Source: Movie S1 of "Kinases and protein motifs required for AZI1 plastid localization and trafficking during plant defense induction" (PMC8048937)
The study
AZI1 is a lipid transfer protein-like membrane protein needed for systemic immunity in Arabidopsis. Earlier work placed pools of it at the plastid envelope, endoplasmic reticulum, plasma membrane and plasmodesmata. The authors ask which parts of the protein and which cell components affect where it goes in the cell.

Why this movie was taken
It is part of the tests of how AZI1 relates to the cytoskeleton. Leaves of Nicotiana benthamiana were agroinfiltrated to transiently co-express full-length AZI1 fused to GFP (green) and RFP-TUB6, a tubulin fusion that marks microtubules (red). No drug or defence treatment is mentioned for this movie. It is a single-panel, live laser-scanning confocal series taken at low resolution and maximum speed. The printed clock runs from 0.0 to 25.5 s over 18 frames, about 1.5 s apart. No scale bar is visible. Plastid autofluorescence is blue in the related figure; whether it is included here is not stated.

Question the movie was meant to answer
Where is the AZI1:GFP signal relative to the microtubule marker, and does this change over time?

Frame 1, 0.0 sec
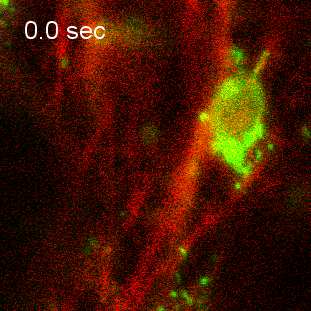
AZI1 is a lipid transfer protein-like membrane protein that *Arabidopsis* needs for systemic immunity. Here, *N. benthamiana* leaf cells make its GFP fusion alongside RFP-TUB6, which is incorporated with native tubulin into microtubules. In leaf epidermal cells generally, a large vacuole presses the cytoplasm into a thin cortical layer and strands; ER and organelles stream through it mainly by myosin on actin, while microtubules guide or anchor some of them. The movie tests whether AZI1-bearing membranes lie along microtubules, and whether that relationship holds over seconds.

At the start, AZI1:GFP is concentrated in membranes around a large rounded body, thickest at one end, with a thin straight extension from the other. This could be a nucleus wrapped in ER and possibly plastids, or a large plastid with a stromule; without a scale bar both fit. Smaller AZI1 bodies lie around it and farther along the cytoplasm. RFP-TUB6 marks a broad band beside the large body and several thinner filaments, probably microtubule bundles. The straight extension lies along one filament, which carries on past its tip where AZI1 stops, so this overlap is not GFP signal leaking into the tubulin channel. Another filament passes the small AZI1 body beyond the thick end. In other work on these leaf cells, stromules extend along microtubules [PMC5815851]. The brightest AZI1 mass has no matching tubulin pattern and most filaments carry little AZI1, so AZI1 does not simply coat microtubules. One frame cannot separate attachment from chance proximity.

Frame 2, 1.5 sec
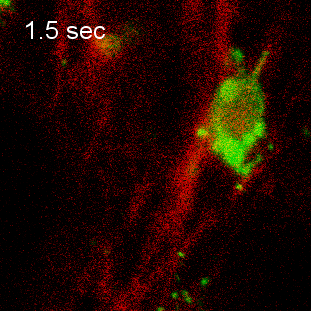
Traffic along the edge of the large body is selective: one AZI1 body moves while most of its neighbours hold still. If it is the same body in both frames, the one beside the tubulin band has slid along that band toward the AZI1-rich end, covering roughly a quarter of the large body's width in 1.5 s. The stalk-like extension, the body beyond the thick end and most of the distant cluster barely move, so the whole cell is not drifting.

The mover is probably a small organelle or ER-linked body carried by myosin on unlabelled actin running alongside the microtubules. If the large body is a nucleus about 10 µm wide, the speed is near 2 µm/s, typical of plant streaming, but without a scale bar microtubule-based transport remains possible. The extension and the body beyond the thick end both still lie on thin tubulin-marked filaments, so microtubules are candidate tethers for them, though alignment alone does not show attachment. General dimming of both markers probably reflects imaging rather than protein loss.

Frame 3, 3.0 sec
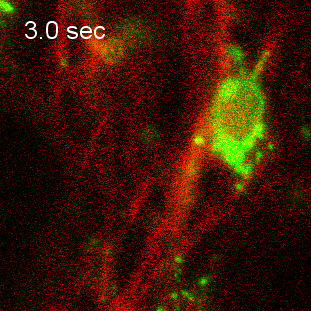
The AZI1 body beside the large body is still travelling along the tubulin band, more slowly. It covers about a sixth of the large body's width, against a quarter before, or roughly 1 µm/s if that body is a 10 µm nucleus. Two steps in the same direction favour directed transport over random jitter. The slowing suits the stop-and-go movement of plant organelles on actin, but doesn't exclude microtubule motors. Farther along, one small body shifts slightly while its neighbour stays put, so movement remains selective.

At the AZI1-rich end, a short strand now looks more like a separate spot, perhaps an ER tubule rearranging or leaving the focal plane. Faint AZI1 signal is clearer within the tubulin band, possibly ER sharing the same cytoplasmic strand, and faint rounded bodies show elsewhere, probably out-of-focus plastids. Both markers have brightened together, so these need not be newly arrived, and the earlier dimming was not protein loss.

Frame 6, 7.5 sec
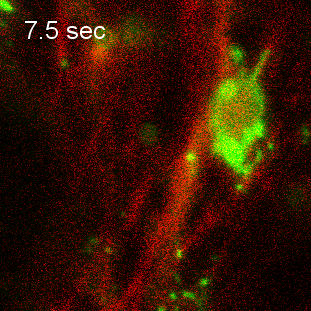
The small AZI1 body keeps travelling the same way, now following the tubulin band past the AZI1-rich end of the large body. It covers about a third of that body's width in 4.5 s, near 0.7 µm/s if the large body is a 10 µm nucleus. The steps vary modestly, with no pause or reversal, so sustained, slower transport describes this stretch better than the stop-and-go I suggested earlier. Myosin on unlabelled actin remains likely, but a microtubule motor could also fit.

A faint, rounded AZI1 body in the neighbouring cytoplasm moves roughly the opposite way and partly separates from a tubulin-rich patch, so at least some overlap is transient. In the distant cluster ahead of the mover, a small AZI1 body jogs back toward the large body only in the last step.

At the AZI1-rich end, isolated spots now read as a small open loop, probably an ER tubule reshaping or coming into focus. The main mass stays put, and so does the straight extension, still aligned with its tubulin filament.

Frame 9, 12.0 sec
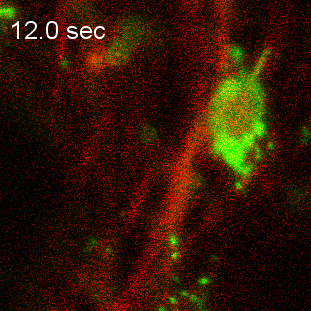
The moving AZI1 body breaks into a sprint, then slows, so its transport is stop-and-go after all and the steady motion I favoured last time was only one phase. It first creeps about a fifth of the large body's width, then apparently covers a full width in 1.5 s, then about a third more, always along the tubulin band. This assumes it is one body, though no comparable spot stays behind. The burst is near 7 µm/s for a 10 µm nucleus, and over 3 µm/s even for a 5 µm plastid. Known plant kinesins are mostly slower, so myosin on unlabelled actin beside the microtubules is now more likely.

It ends close to another small AZI1 body that has only jogged away and back, perhaps tethered; contact is not resolved. Elsewhere, the faint AZI1 body and tubulin-marker patch shift together. That compact patch is probably cytoplasm or a plastid rather than microtubules. The main mass and extension hold still.

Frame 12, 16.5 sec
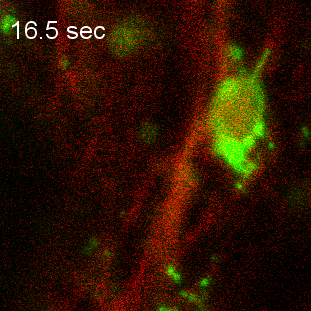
The mover now has company: two AZI1 bodies travel on as a close pair, so the one I called perhaps tethered is mobile after all. Each 1.5 s step first covers about a fifth of the large body's width, near 1.3 µm/s if that is a 10 µm nucleus, then the pair slows to roughly half that as it nears a cluster of AZI1 bodies. The early pace matches the 0.6–1.5 µm/s averages of Golgi, mitochondria and vesicles in this species [PMC4591342]. The two members draw closer and change orientation, suggesting shared flow or a physical link, but not fusion. The pair also drifts off the tubulin-rich band where that bends away, so this band is not its only guide; a separate actin track with myosin fits better, though dim microtubules could be missed.

Elsewhere, the compact tubulin-marker patch edges away from the faint AZI1 body, then vanishes within 1.5 s, more likely leaving the focal plane than depolymerising, since the main band persists. The small AZI1 loop opens as one strand fades, consistent with ER remodelling or a focus change. The main mass stays anchored.

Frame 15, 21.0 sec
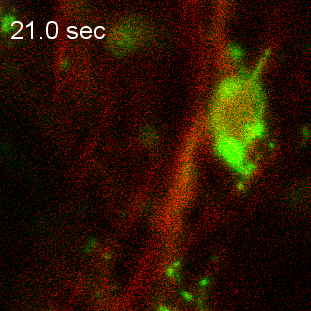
The moving AZI1 pair has stopped travelling and now pivots. One member stays almost in place while its partner swings from the far side, round the flank, to the side facing the large body. A link between them or local shear in the streaming cytoplasm could do this, though a similar body replacing the partner can't be excluded. Next to them, a stretched AZI1 element draws into a compact spot, probably a membrane tubule shortening or tilting out of focus.

The band of tubulin marker shifts over the same seconds: its lower part now reaches toward the pair, with faint AZI1 signal along it. This weakens my reading that the pair had left the band; both may share a moving cytoplasmic strand, which still isn't proof of microtubule binding.

The main mass, anchored until now, reorganises locally in the last step. The bridge joining its thick end to a side patch thins while the patch broadens, which suits ER remodelling, though a slight focus change could contribute. The straight extension stays fixed.

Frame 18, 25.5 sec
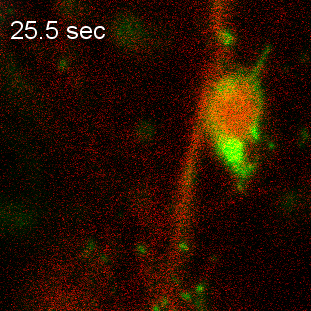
For 3 s the AZI1 membranes barely move: the pair stays parked, and the bridge at the thick end is clearly continuous again, so the thinning I called reorganisation was transient. The straight extension still lies along its tubulin filament. Meanwhile the tubulin-marked band bulges locally, with faint AZI1 signal inside, probably cytoplasm passing along a shared strand.

In the last 1.5 s much changes at once. The large body fills with tubulin-marker signal, its bridge disappears, the band narrows, and the thin filaments fade, including the one beyond the extension's tip. Such synchrony suggests a shift in optical section away from those filaments, perhaps onto tubulin-rich cytoplasm over a nucleus; plastid autofluorescence bleeding through is an alternative. It isn't evidence of tubulin import or depolymerisation.

The parked pair is replaced by two separated AZI1 bodies, one on the band. With the section changed, these may be different bodies; if they are the same, they split, weakening the idea of a lasting link. An AZI1 body near the base of the extension also appears on the band. Overall, mobile AZI1 bodies meet the tubulin-rich band intermittently, while the extension stayed aligned with a filament until the section shifted; AZI1 does not label microtubules as a whole.

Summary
AZI1:GFP, a lipid transfer protein-like membrane protein, sits in two kinds of membrane here: an anchored store and a mobile fraction. The store surrounds a large rounded body, either a nucleus wrapped in ER and perhaps plastids, or a plastid with a stromule. It keeps its thick end and straight extension throughout, and the extension lies along a thin RFP-TUB6 filament from 0 to 24 s. One small AZI1 body creeps beside the broad tubulin band from 0 to 9 s, then apparently sprints one large-body width in about 1.5 s, assuming it is the same body. By 12 s it lies near a second body. The two travel as a pair to 16.5 s, then stall and pivot by 21 s. In the last 1.5 s two separated bodies replace the pair, while the large body's tubulin-marker signal rises and thin filaments fade, probably because the optical section shifts. This mix of parking and bursts suits plant organelle transport, which in other work relies mainly on myosin and actin. Neither is labelled here.

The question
The movie answers partly, and differently for the two fractions. Most AZI1:GFP is not on tubulin-marked structures: its brightest mass stays distinct from the band beside it. The still extension is the exception. It overlies a tubulin filament that continues past its tip, where AZI1 is absent, so this is real overlap rather than signal leak; a small still body beyond the thick end lies on another filament. For mobile AZI1, overlap is local and changes within seconds: a small body runs along the band at 0–9 s, the pair lies at its edge at 12 s and beyond its bright part at 16.5 s, and one body is on it at 25.5 s. Faint AZI1 also appears within the band, where a shared cytoplasmic strand explains contact as well as binding does. So stable alignment holds for one or two parked structures, not microtubules generally, and attachment itself is not shown.

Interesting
First, the straight extension keeps its position and its tubulin filament while nearby bodies move. Stromules in *N. benthamiana* epidermis extend along microtubules and anchor on actin [PMC5815851], so an anchored stromule is a good candidate; an ER strand is the alternative. Its apparent width, about an eighth of the body's, would be 0.6 µm for a 5 µm plastid, within the under-0.8 µm range of stromules [PMC4719081], but 1.2 µm for a 10 µm nucleus. I am sure of the alignment, not the identity. Stromal and ER markers would identify it; oryzalin or laser severing would test anchoring.

Second, the AZI1 body creeps and then sprints (9–10.5 s). Over 3 µm/s, even if the large body is only a 5 µm plastid, favours myosin: myosin-driven membrane bodies in this species mostly move at 2–9 µm/s [PMC4591342], against 0.17 µm/s for pollen-tube mitochondria on microtubules [PMC3402901]. I am moderately confident, given uncertain identity and scale. Calibrated, faster imaging with an actin marker, comparing latrunculin B with oryzalin, would test this.

Third, AZI1 stays massed at one end of the large body, even after the late section shift. This could be an ER–plastid contact zone, as an envelope contact-site marker forms a polar patch on small epidermal chloroplasts [PMC10726010], or an aggregate from overexpression. I am sure of the asymmetry, not its cause. Native-promoter AZI1:GFP, nuclear and plastid markers, and FRAP, which reports protein exchange, would separate these.

